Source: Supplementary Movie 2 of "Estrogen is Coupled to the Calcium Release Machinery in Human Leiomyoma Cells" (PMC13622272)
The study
The authors load cultured immortalized human leiomyoma cells (HuLM) with the calcium dye Fura-2, add 17β-estradiol (E2) or drugs acting on the membrane estrogen receptor GPR30, and record calcium in single cells.

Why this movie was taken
It is the antagonist test. Serum-starved living cells were pre-incubated with G-15, a selective GPR30 antagonist, then given E2 (probably 1 µM; G-15 dose not stated). Single widefield view, 40X objective, pseudocoloured Fura-2 ratio (340/380 nm excitation). For a companion figure, blue is baseline and green/yellow is higher cytosolic calcium; no colour scale is shown here. Methods give one image every 2 s and E2 after 1 min of baseline, but a figure legend says 2 min; the exact timing of this file is unknown. No clock or scale bar.

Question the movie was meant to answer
What does cytosolic calcium do in individual cells when E2 is added after G-15 pre-incubation?

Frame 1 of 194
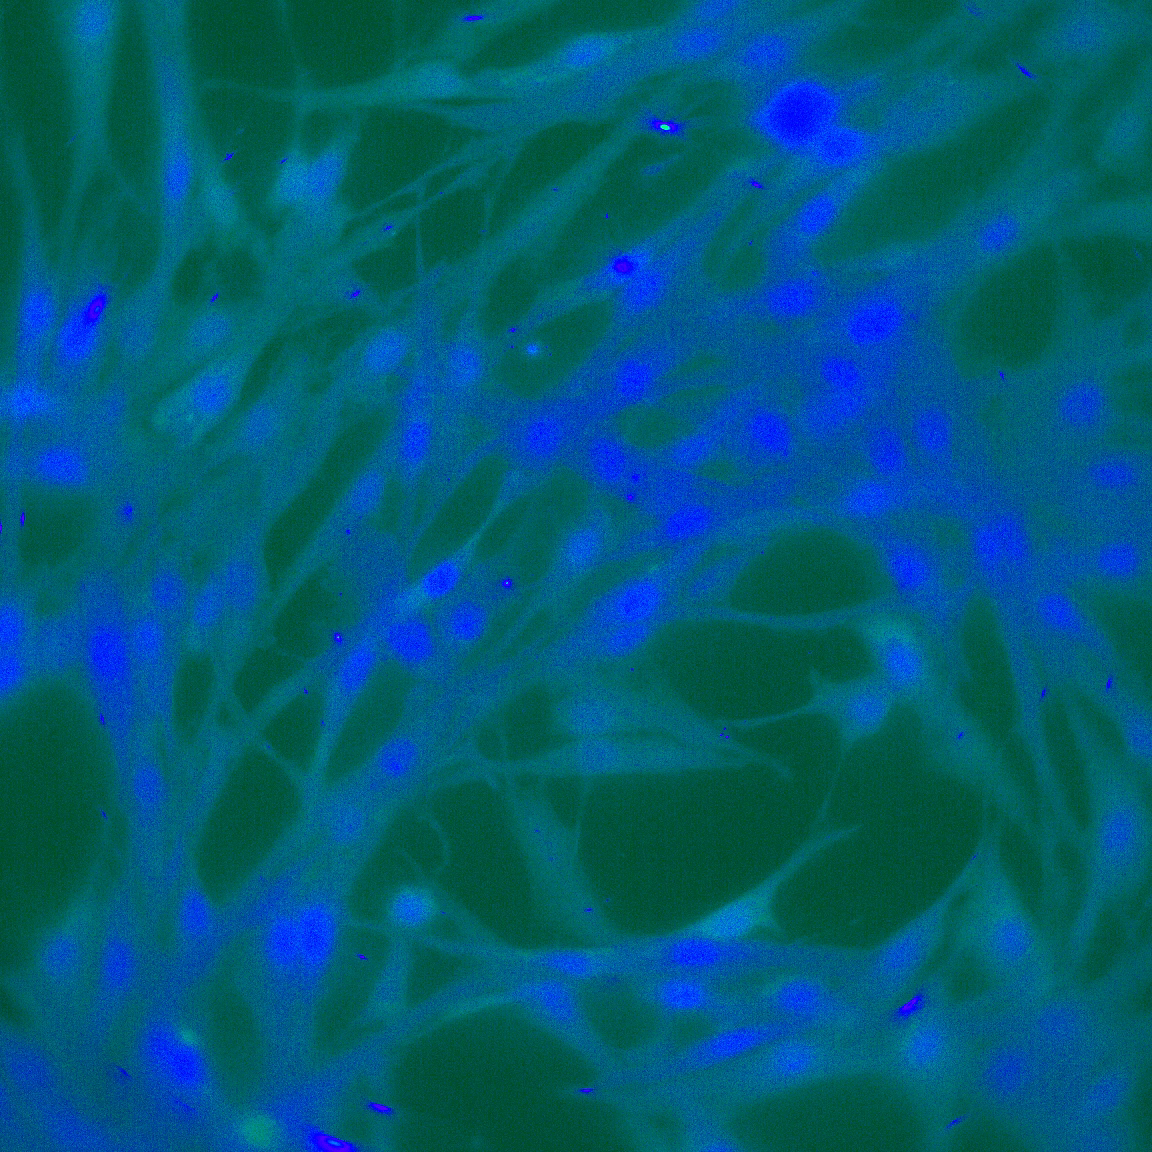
These are human fibroid smooth muscle cells, long and spindle-shaped, lying in overlapping bundles and reaching across cell-free gaps with thin processes. At rest, such cells generally hold cytosolic calcium near 100 nM: pumps return it to the endoplasmic reticulum or export it, leaving steep gradients that a signal can release within seconds. Estradiol can act this fast through GPR30, a G-protein-coupled receptor, probably by IP3-driven store release, calcium entry or both. Here G-15 should already occupy GPR30, so the test is whether estradiol still raises calcium. A remaining response would suggest incomplete block or another route, such as membrane-associated ERα.

The cells appear to be at rest: most cell bodies share a low Fura-2 ratio, and no cell stands out with a strong, cell-wide elevation. Serum starvation probably helps by removing growth factors that mobilise calcium. A few cells have a slightly higher ratio beside the nucleus, which could be mildly raised calcium or dye held in organelles. The ratio is lowest over the thick nuclear regions and drifts toward the background value in thin processes, so that gradient probably reflects dye signal over background more than calcium. One frame cannot exclude spontaneous oscillations.

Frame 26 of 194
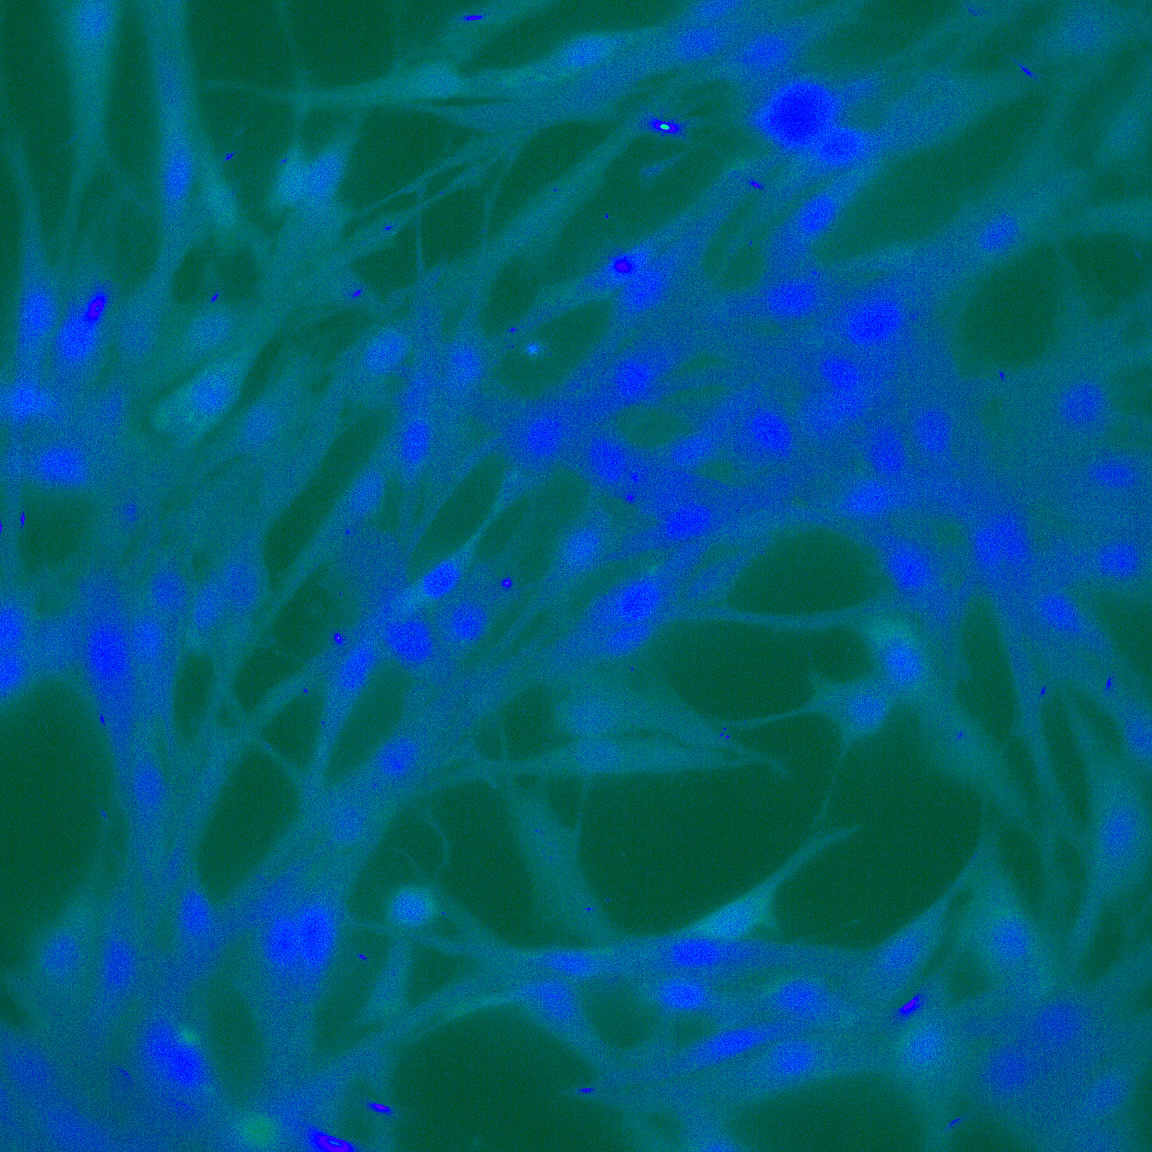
Most fibroid cells stay at rest: no cell fires and no wave passes along the bundles. If images are 2 s apart, this is about 50 s and probably still the baseline before estradiol, so the quiet cannot yet be credited to G-15. It makes frequent, large spontaneous oscillations unlikely here, suggesting that leak into the cytosol is balanced by SERCA and plasma-membrane extrusion. The slightly higher ratio beside some nuclei persists, which fits dye in organelles or a steady local difference better than a brief release event.

Two cells are not quite at rest. One in the crowded lower-right corner and an elongated cell farther along the lower edge, right of centre, both begin with a raised ratio that falls steadily, while the nucleus next to the corner cell hardly changes. A decline limited to single cells fits calcium being cleared after a release that began before the recording, and argues against a focus shift, which should affect overlapping neighbours too. So some cells were probably already active before any hormone, and their fall is opposite to the rise expected from store release.

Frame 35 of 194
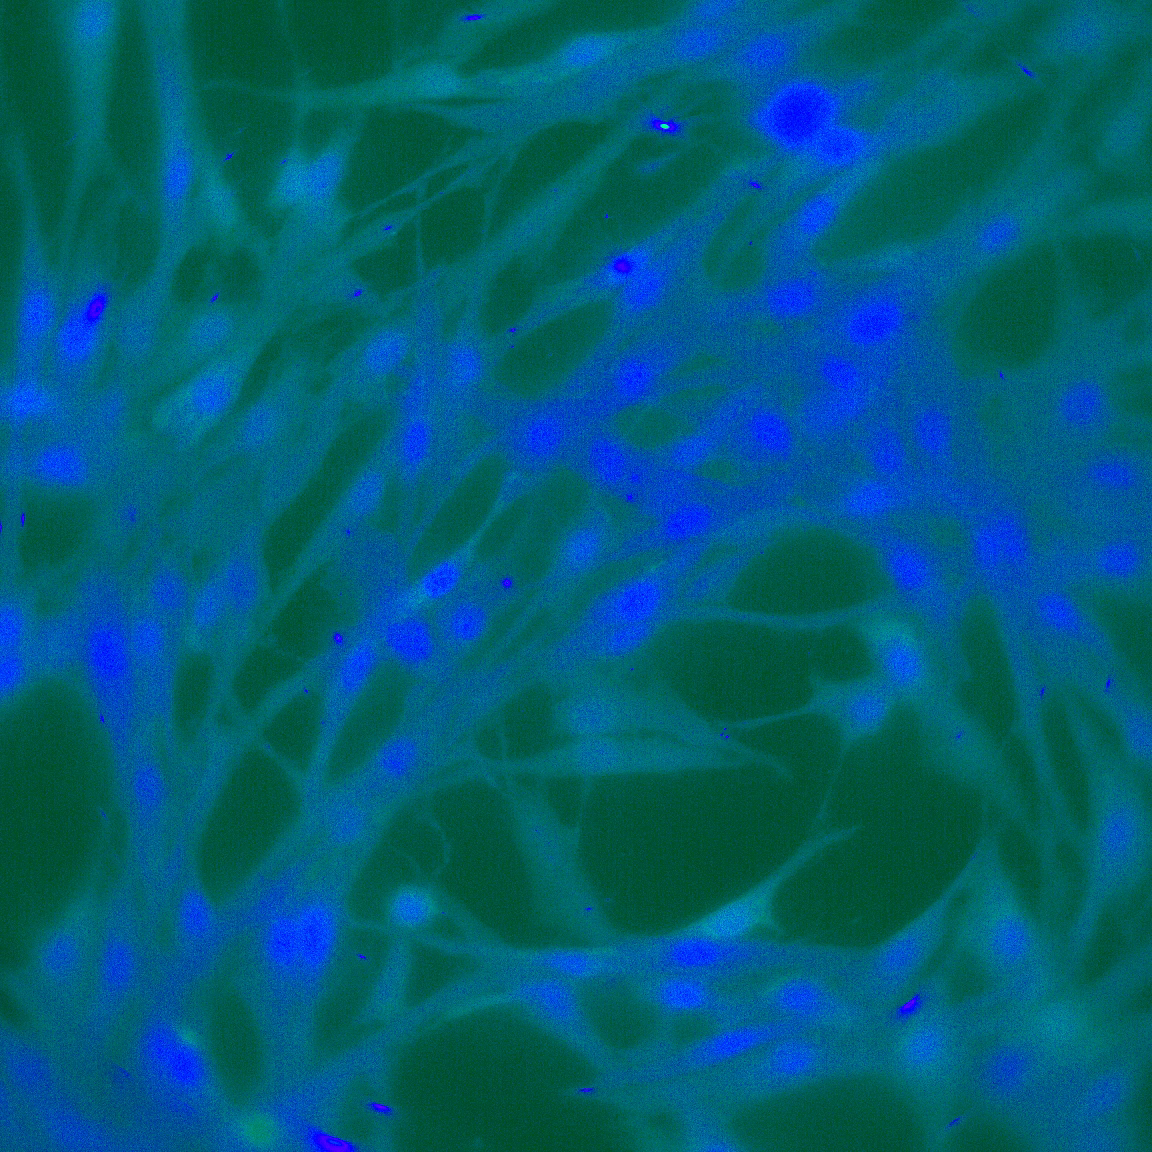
One fibroid cell in the crowded lower-right corner now raises its cytosolic calcium, just after the bath seems to be disturbed. At frame 31 (60 s at 2 s per image) the ratio jumps for a single frame in cells and cell-free gaps alike. No cellular signal would do this, but liquid being added could, and 60 s matches the 1 min schedule. The corner cell, whose ratio had almost finished drifting down, starts to climb in the next frame and is near its peak by frames 34 to 35. The rise spreads across the cell body and erases the low-ratio patch over its nucleus, as expected when calcium also enters through nuclear pores. Speed and spread suggest IP3-receptor store release, perhaps with calcium entry, though the movie cannot separate them.

The timing makes a link to the addition plausible. The cell could be responding to estradiol that escapes G-15 block, or to the flow itself: in cultured human bladder interstitial cells, a change of flow triggers unsynchronised calcium transients [PMC7432121]. A chance spontaneous pulse is also possible, since this cell had probably been active before. Its neighbour's nucleus stays low and almost all other cells remain near rest, so there is no shared response.

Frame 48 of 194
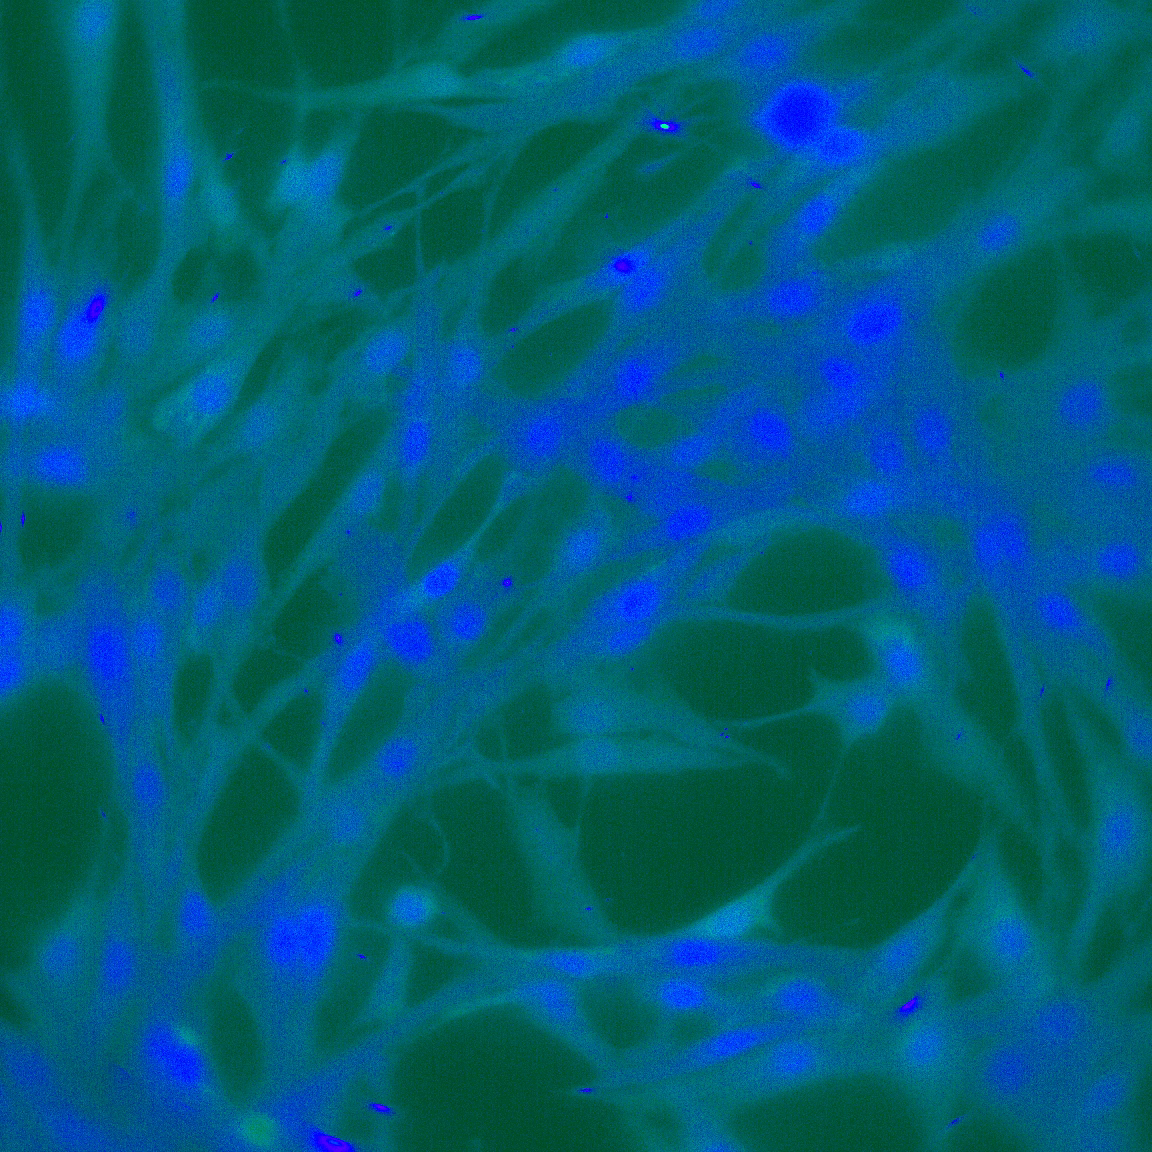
The responding fibroid cell in the lower-right corner clears most of its calcium. The ratio peaks around frames 34 to 36, is half gone by about frame 42 and still holds roughly a quarter of the rise at frame 48, by which time the low-ratio patch over the nucleus is back. The elevation stays above half its peak for about 20 s if images are 2 s apart. A brief rise with steady decay fits a pulse of store release that shuts off, probably as IP3 receptors close, while SERCA refills the store and plasma-membrane pumps export the rest. Sustained calcium entry would be expected to leave a plateau, and none is visible. This decay is about twice as fast as the cell's earlier decline, so the two need not be the same kind of event.

Its immediate neighbours do not join in, but the rest of the field is not wholly silent. A slender cell on the rim of the gap below the dense upper-right sheet climbs slowly from about frame 33, reaching roughly a fifth of the corner cell's displayed rise by frame 48. A still weaker rise appears and fades at the top of that sheet. If the disturbance at frame 31 was the estradiol addition, these could be small residual responses under G-15, reactions to flow, or chance activity; most cells stay at rest.

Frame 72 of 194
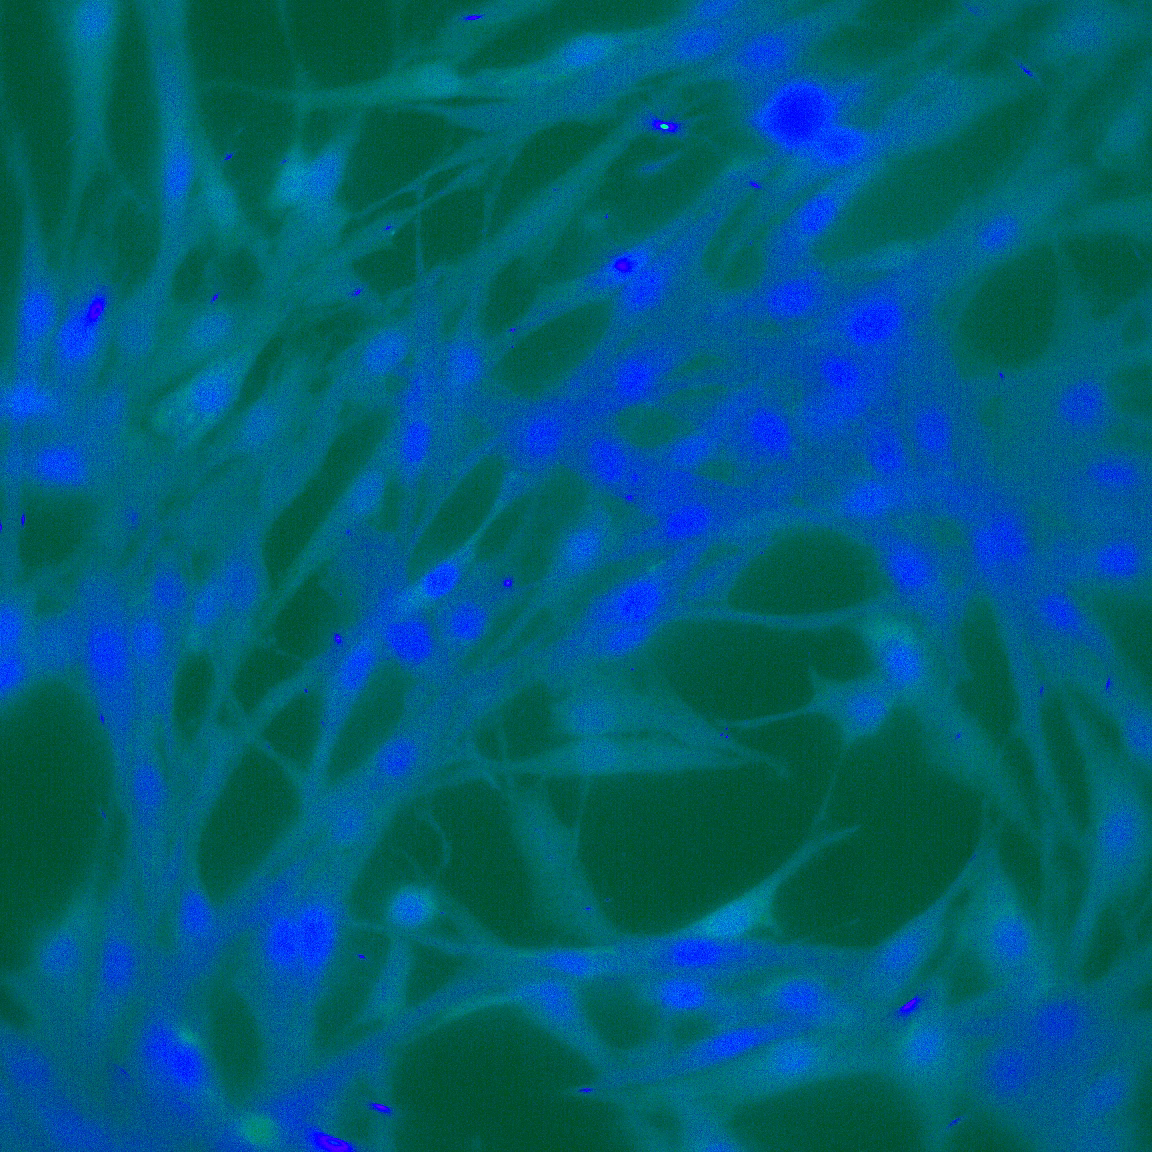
Two fibroid cells now raise their calcium slowly, while the one that fired in the lower-right corner finishes recovering. The elongated cell along the lower edge, right of centre, climbs from about frame 46 to near its peak at frame 72, and the low-ratio patch over its nucleus fills in. A cell at the left side of the field rises from about frame 50, peaks near frame 66 and starts to fall. Both reach only a quarter to a third of the corner cell's displayed rise, and take about 30 to 50 s to do so instead of 4 to 6 s if images are 2 s apart. Such slow, small, cell-wide rises suggest weak store release or modest calcium entry outpacing the pumps for a while, not a regenerative burst. The slender cell on the gap rim peaks at about frame 50 and is nearly back to rest by frame 60.

At about 142 s, estradiol should be present under either stated schedule, and for about 80 s if the disturbance at 60 s was the addition. Scattered, unsynchronised rises in a few cells, with most cells quiet and no spreading wave, are far from a shared response, as expected if G-15 blocks most GPR30 signalling. They could be incomplete block or spontaneous activity. Silence in the rest also cannot separate block from unresponsive cells.

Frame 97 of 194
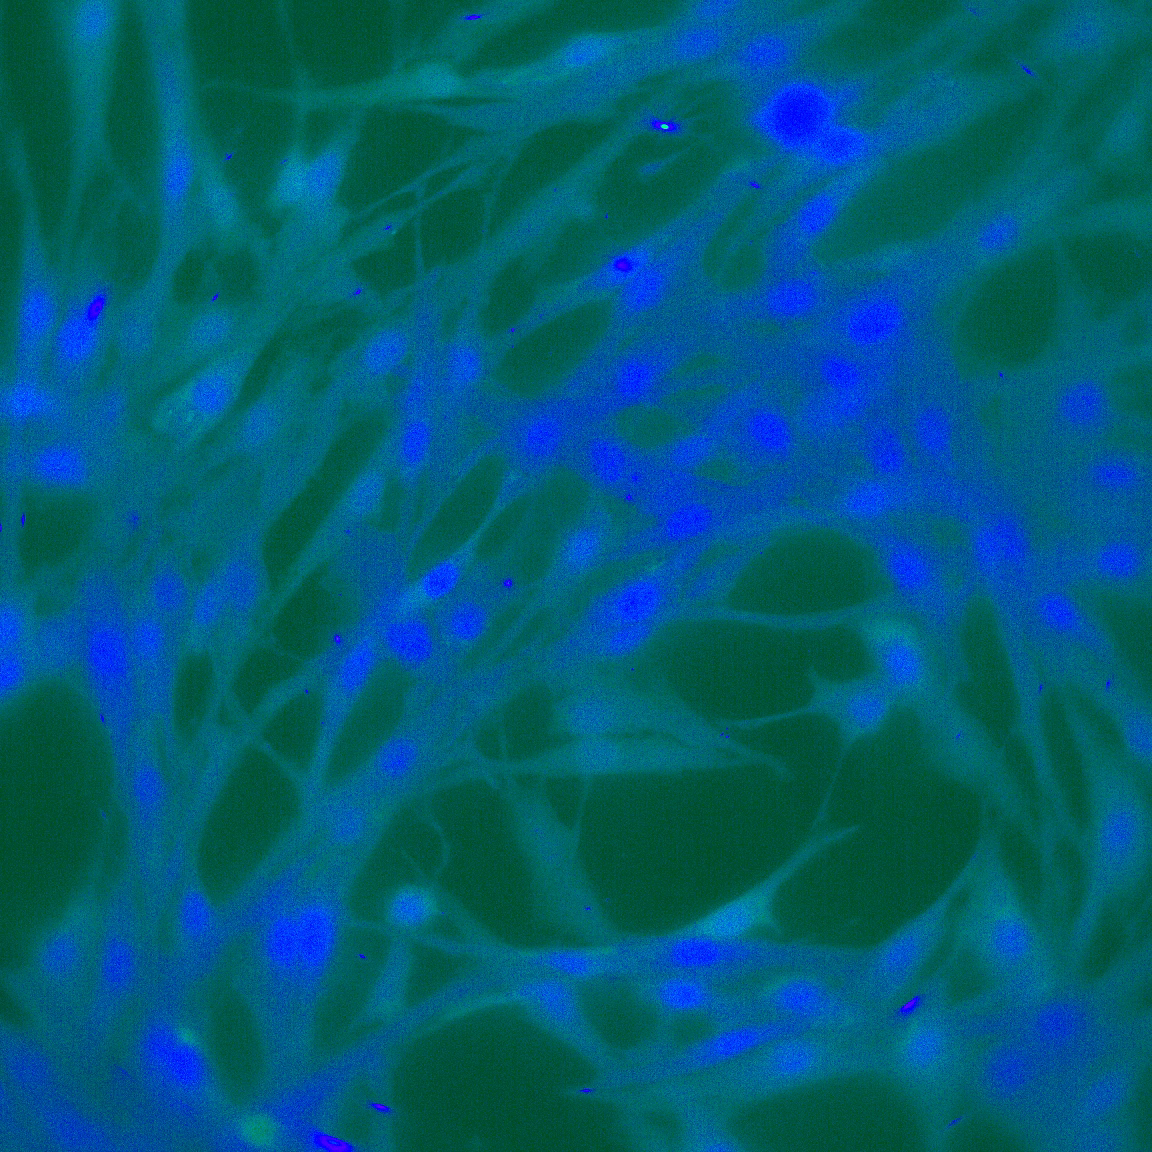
The fibroid cells that rose slowly now clear their calcium, at different rates. The lower-edge cell passes its peak near frame 75 and falls to a little over half of it by frame 97, with the low patch over its nucleus returning; the cell at the left side falls to about a quarter of its peak. Slow, incomplete decline suggests that a small release or calcium entry continues against the pumps, since the lower-right cell cleared a much larger rise faster. No cell fires afresh, and no wave crosses the bundles.

At about 192 s, if images are 2 s apart and the file starts with the baseline, estradiol would have been present for roughly 70 s (2 min addition) or 130 s (1 min, which the disturbance at 60 s favours). In human neuroblastoma cells, estradiol acting on GPR30 evokes a rapid rise from IP3-sensitive stores that G-15 almost abolishes [PMC6928052], so a merely delayed shared response is now less likely. In the paper's companion movie, probably estradiol without antagonist, nearly all cells rise together. Against that, the near-silence here fits G-15 keeping GPR30 from driving store release, although the two fields differ and this movie cannot show that these same cells could have responded.

The lower-right cell stays low about 2 min after its peak, which favours a single pulse over regular oscillation.

